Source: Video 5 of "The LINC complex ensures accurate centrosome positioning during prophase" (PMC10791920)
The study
The authors film human cells entering mitosis and reconstruct centrosomes, nucleus and cell outline in 3D, to ask whether external or nuclear cues influence where the centrosomes lie relative to the nucleus. Among the nuclear components tested are SUN1 and SUN2, nuclear envelope proteins of the LINC complex, which links the nucleus to the cytoskeleton.

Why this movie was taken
It shows an RPE-1 cell (untransformed, near-diploid human line) treated with a lentiviral shRNA against SUN1; depletion varies from cell to cell in this population. Video 4 is the untreated counterpart. The cell sits on a fibronectin-coated coverslip without a micropattern. Magenta is histone H2B-GFP (chromatin); grey is tubulin-RFP (microtubules). The large panel is the top projection; the strips at the right and bottom are lateral projections. Spinning-disc imaging, 17 planes 0.5 µm apart, one stack every 20 s. The printed clock is min:sec, from -12:20 to 05:40; time zero is nuclear envelope permeabilization. Scale bar 10 µm (printed in the frame; the caption's "mm" appears to be an error).

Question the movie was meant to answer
When SUN1 is depleted, how do the two centrosomes behave relative to each other and to the axes of the nucleus as the cell enters mitosis?

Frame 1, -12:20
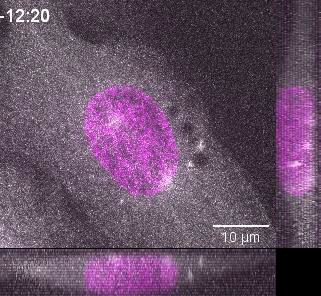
An RPE-1 cell about 12 minutes before its nuclear envelope gives way carries the parts that will build a spindle: chromatin (H2B), microtubules (tubulin) and two centrosomes, the microtubule-organizing centres that become the poles. In prophase, kinesin-5 normally drives the centrosomes apart, while dynein at the nuclear envelope holds them close to the nucleus. SUN1 and SUN2 span the inner nuclear membrane and bind nesprins in the outer one, forming LINC bridges that couple the nucleus to microtubules and actin. Earlier work suggests that centrosomes tend to settle across the short nuclear axis before envelope breakdown. Depleting SUN1 asks whether that placement needs the bridge, although the extent of depletion in this particular cell is unknown.

The cell is probably in late G2 or early prophase. Its chromatin fills a smooth oval nucleus, roughly 21 by 15 µm seen from above but only about 6 µm thick, so its shortest axis is vertical; the chromatin is mottled, without distinct threads. The best centrosome candidates are a hazy tubulin patch lying over one half of a flat nuclear face, the one toward the cell's broad, presumably coverslip-side base, and a focus overlapping the opposite tip. They are already about 14 µm apart, roughly along the long axis, and both overlap the nucleus. Two smaller bright specks about 4 µm apart beside dark vacuoles sit off the nucleus without visible rays and are more likely tubulin-RFP aggregates.

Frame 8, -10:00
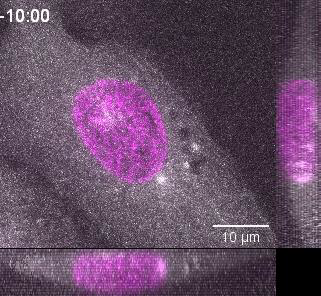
The nucleus drifts about 2.5 µm while the tubulin focus at one end of its long axis moves only about half as far, so that end of the nucleus and the microtubule organizer are shifting relative to each other. The focus first overlapped the nuclear outline, reached its edge within about a minute, and now sits compact and bright just off the tip, some 1.5 µm farther from the nuclear centre. The change in contact therefore reflects nuclear movement at least as much as centrosome movement. Weaker LINC coupling could allow this, but cells with intact SUN1 can also show such slippage.

The hazier tubulin patch over the opposite half of the nucleus roughly follows it and shows faint short rays at moments, as expected of a second centrosome lying on the flat face. The pair stays 14–15 µm apart near the long axis, so no further separation is evident. The two specks beside the vacuoles keep their roughly 4 µm spacing and send out no rays. Chromatin shows a clearer rim and darker gaps, perhaps early condensation.

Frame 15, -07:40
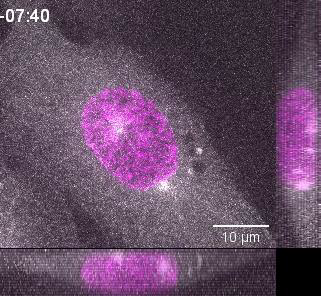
Both centrosome candidates stay with the nucleus and become easier to recognise. The nucleus swings back about 2 µm toward the tubulin focus at its tip, mostly in the first 40 seconds, and from then on the focus stays against the nuclear edge. The earlier gap was therefore transient and does not show lost tethering. Residual SUN1, SUN2, or dynein recruited to nuclear pores through BICD2 (PMC2850381) could maintain contact, although SUN depletion has been reported to lower dynein on the envelope (PMC13434721).

The hazy patch over the other half of the nucleus gathers into a brighter spot with a diffuse halo, lying along one flat face in the side views, and by -08:40 to -08:00 it sends out a few short tubulin rays. This fits a second centrosome gaining microtubules, though coming into focus could contribute. It has crept over 1 µm toward the nuclear centre, so the projected spacing narrows from about 15 to 13 µm, still roughly along the long axis.

Chromatin looks coarser, consistent with early prophase. The vacuole-side specks stay about 4 µm apart and organise no aster.

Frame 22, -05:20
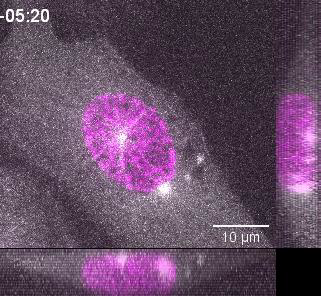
The spot over the nucleus is now maturing into an unmistakable microtubule aster, confirming it as the second centrosome. Its core brightens and sharpens, and over the last minute its tubulin rays become longer and distinct, one running about 5 µm along the nuclear surface and a fainter one toward the opposite flank. The focus at the nuclear tip also becomes brighter and more compact. In prophase, mitotic kinases such as Plk1 and Aurora A drive γ-tubulin recruitment and nucleation at both centrosomes, probably the process here.

The aster slides nearly another micrometre toward the middle of the nucleus's flat face, while its partner stays against the tip. Their projected spacing falls from about 13 to 12 µm, so one centrosome sits near an end of the thin vertical axis and the other, closer to mid-height, at an end of the long axis, not opposite each other. Both remain apposed to the nucleus, so any SUN1 loss has not detached them.

Chromatin grows patchier and the nuclear outline shortens slightly, consistent with advancing condensation.

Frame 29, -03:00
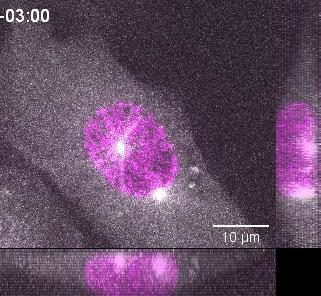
Both centrosomes are nucleating more strongly, yet they are not moving to opposite sides of the nucleus. The aster on the flat face builds a brighter core within the first minute. Its tubulin rays, probably microtubule bundles, lengthen along the nuclear surface, first toward one long flank and then several micrometres toward the other. The tip centrosome also shows a faint, short fibre over the nucleus at -05:00 and -04:00, which does not persist. Dynein on the envelope could be holding and aligning these bundles, but the movie does not test that.

Projected spacing stays near 12 µm until about -04:20, then falls to about 11 µm. The two lie within about 1.5 µm of each other in depth, so tilt does not explain the approach. Net outward kinesin-5 drive is therefore not evident. In U2OS cells, forces opposing kinesin-5, including envelope dynein, move separated centrosomes back toward the middle of the nuclear underside (PMC7262599); something similar, or nuclear shortening, could act here. Relative to the nucleus, the aster shifts slightly off centre and its partner slides about 1 µm along the edge near the tip.

Chromatin is patchy within a still-smooth outline, and tubulin remains excluded from the nucleus, consistent with an intact envelope. The vacuole-side specks have closed to about 3 µm but still organise no asters.

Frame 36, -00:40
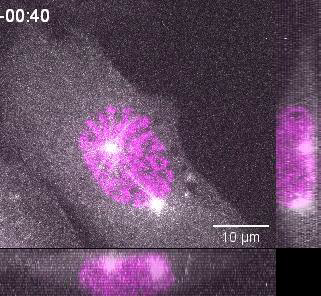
In the last minutes before time zero, the cell reverses the centrosomes' approach while its nuclear envelope begins to lose its barrier. Projected spacing stays near 11 µm until about -01:40, then widens to about 13 µm by -00:40. The aster slides roughly 1 µm from the nuclear centre, away from its partner, and slight nuclear lengthening may contribute. The pair still lies roughly along the long axis, one over the flat face and one at the tip, both against the nucleus.

From about -02:20, and strongly by -01:20, the tip centrosome also projects a straight tubulin fibre across the nuclear surface toward the aster. Overlap between microtubules from both centrosomes would give kinesin-5 antiparallel tracks to push along. The timing fits, but overlap is not resolved, and dynein pulling could also separate them.

Chromatin condenses into thick, finger-like chromosomes that scallop the nuclear outline and radiate around the aster. Microtubule bundles are probably grooving the envelope there. Over the last minute the dark nuclear interior fills in: tubulin in the half away from the aster rises from about half to two-thirds of the cytoplasmic level. Soluble tubulin is probably leaking in, so permeabilization seems to start gradually before the assigned time zero, although overlying microtubules could add some signal.

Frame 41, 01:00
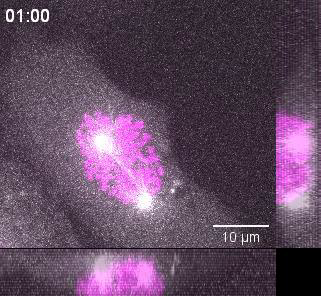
The envelope barrier opens and the cell goes from prophase to prometaphase, with its two centrosomes still along the nucleus's former long axis. Tubulin over the nuclear region climbs from about two-thirds of the cytoplasmic level at -00:40 to near parity by -00:20 and above it by 01:00, as soluble tubulin enters and new microtubules form. Spacing widens slightly, from about 13 to 14 µm around time zero, holds for some 40 seconds, then returns to about 13 µm. The late separation therefore does not carry on as a sustained drive. One centrosome remains over the flat face and the other at the tip, so the spindle starts from an asymmetric arrangement.

Both asters brighten and broaden, especially the one on the face, consistent with mitotic nucleation. A straight tubulin fibre still spans the chromatin between them, and could be an early spindle bundle or lie over its surface.

The chromosome mass shrinks by roughly 1.5 µm along its long axis and just under 1 µm across it, and its radiating fingers become less regular. In the side view, the face aster now protrudes beyond the chromatin. Microtubule forces may be gathering the chromosomes; in other human cells, actomyosin on nuclear remnants compacts them, and that network needs LINC complexes (PMC6634967), so it could be weakened here.

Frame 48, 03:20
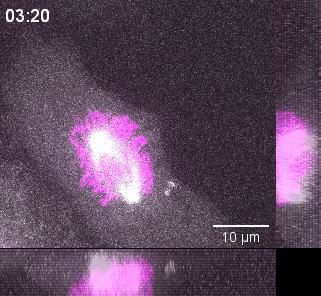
Prometaphase spindle assembly is now under way: the two centrosomes draw together as microtubules fill the space between them. The spacing of their bright cores falls from about 13 to 10 µm by 02:20 to 02:40, then stays between 10 and 11 µm. The tip centrosome moves most in the field, about 2 µm, so that chromosome arms now extend beyond it. The chromosome mass shifts the same way by about 1.5 µm, however, so relative to the chromosomes the face centrosome moves inward at least as much. With the envelope open, dynein and new chromosome attachments could pull the poles inward against kinesin-5. The poles differ in depth by only about 1 µm, so tilt explains little of the approach.

The single straight fibre gives way between 01:40 and 02:00 to several strands, and by 02:40 tubulin arcs run along both flanks between the poles, enclosing a dimmer centre. By 03:00 one arc is a thick, curved bundle from the tip pole. Chromosomes increasingly lie around this tubulin, suggesting the ring-like arrangement known from early prometaphase; kinetochore attachments are not resolved. In the side views the face aster still protrudes beyond the chromatin on the presumed coverslip side. The spindle nevertheless becomes bipolar, keeping its axis roughly along the former long nuclear axis.

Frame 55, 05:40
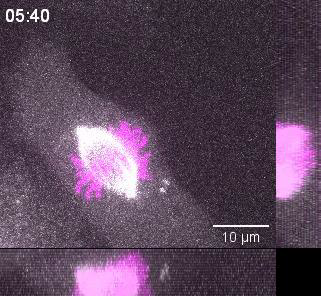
The cell now has a well-shaped bipolar spindle, with its poles at opposite ends of the chromosome mass. The bundles along both flanks thicken by about 03:40, and the broad face aster tapers into a pointed pole. Tip to tip, the spindle lengthens only slightly, from about 13.5 to 14 µm. The former face pole moves outward by about 2.5 µm while the other shifts about 1 µm in the same direction, and the axis turns by nearly 10°. Much of the gain in spacing from the earlier bright cores is thus the aster focusing to an apex.

In the side views both poles move about 1 µm farther from the presumed coverslip side, deeper into the chromosome mass, while their depth difference stays near 1 µm or less. Levelling of a tilted spindle therefore adds little to its length; kinesin-5 sliding of antiparallel microtubules probably sustains it. The spindle and chromosomes reach the far limit of the imaged depth, and the cell margins have drawn in, consistent with mitotic rounding.

Chromosomes clear from both poles and gather along the flanks, with arms pointing outward. This suggests congression, probably by kinetochore motors and chromokinesins, but no tight metaphase plate has formed.

In this cell, the centrosomes never faced each other across the short, vertical nuclear axis before permeabilization, yet bipolarity followed. This fits a role for SUN1 in placement, though its depletion here is unverified.

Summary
Centrosomes nucleate microtubules, motors move them along and apart, and links to the nuclear envelope hold them close to the nucleus until they become spindle poles. At -12:20 this RPE-1 cell already had both centrosomes about 14 µm apart: a hazy tubulin patch over a flat nuclear face and a focus at the opposite tip. The tip focus lost contact briefly around -10:00, then stayed against the nucleus. Both nucleated more strongly from about -05:20. Projected spacing fell to about 11 µm by -03:00, then recovered to about 13 µm by -00:40 as chromosomes condensed and tubulin began to enter the nucleus. After permeabilization the cores drew together to 10–11 µm by 03:20 while tubulin arcs formed along both flanks. By 05:40 the cell had a bipolar spindle about 14 µm long along the former long nuclear axis, with chromosomes along its flanks and no tight plate. Kinesin-5, dynein and chromosome attachments are likely force sources, but none was visualized.

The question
In this cell the centrosomes did not settle across the short nuclear axis, which is vertical. One lay over the flat face and the other near the tip; the angle they made around the nuclear centre narrowed very roughly from 135° to 105° by -03:00, then widened to about 145° at time zero. The line between them stayed within about 10° of horizontal and near the long axis, and both stayed close to the nucleus from -07:40. In the untreated cell of Video 4, the centrosomes begin about 21 µm apart across the long axis, then move onto opposite flat faces, so that at time zero they are 3 µm apart in projection and their axis lies about 30° from vertical. The contrast fits a role for SUN1 in placement; other work reports less dynein on the envelope after SUN1 depletion (PMC13434721). The movie answers partly: it is one cell of unmeasured SUN1 level beside one control, with coarse axial views, so population measurements are needed.

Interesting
First, the centrosomes approached before separating again, between about -04:20 and -00:40. Opposing forces may be imbalanced, although nuclear shape change contributes; their small depth difference rules out tilt as the main cause. Moderate confidence; 3D tracking relative to the nucleus, with kinesin-5 or dynein inhibition, would test it.

Second, the two poles behaved unequally after permeabilization. The tip pole moved most in the field before 03:20 and the face pole afterwards, but relative to the drifting chromosome mass the face pole moved substantially in both phases. The poles may experience different chromosome or cortical forces. Low to moderate confidence, because the reference frame matters and the broad face aster has no sharp centre; centriole, kinetochore and cortical dynein markers, or laser cutting of one pole's microtubules, could separate these.

Third, condensing chromosomes radiated around the face aster before time zero (-00:40). Its microtubules may groove the envelope and pre-arrange chromosomes. Low to moderate confidence, since projection could superimpose them; a lamin or nuclear pore marker with brief nocodazole treatment would show whether the grooves exist and need microtubules.

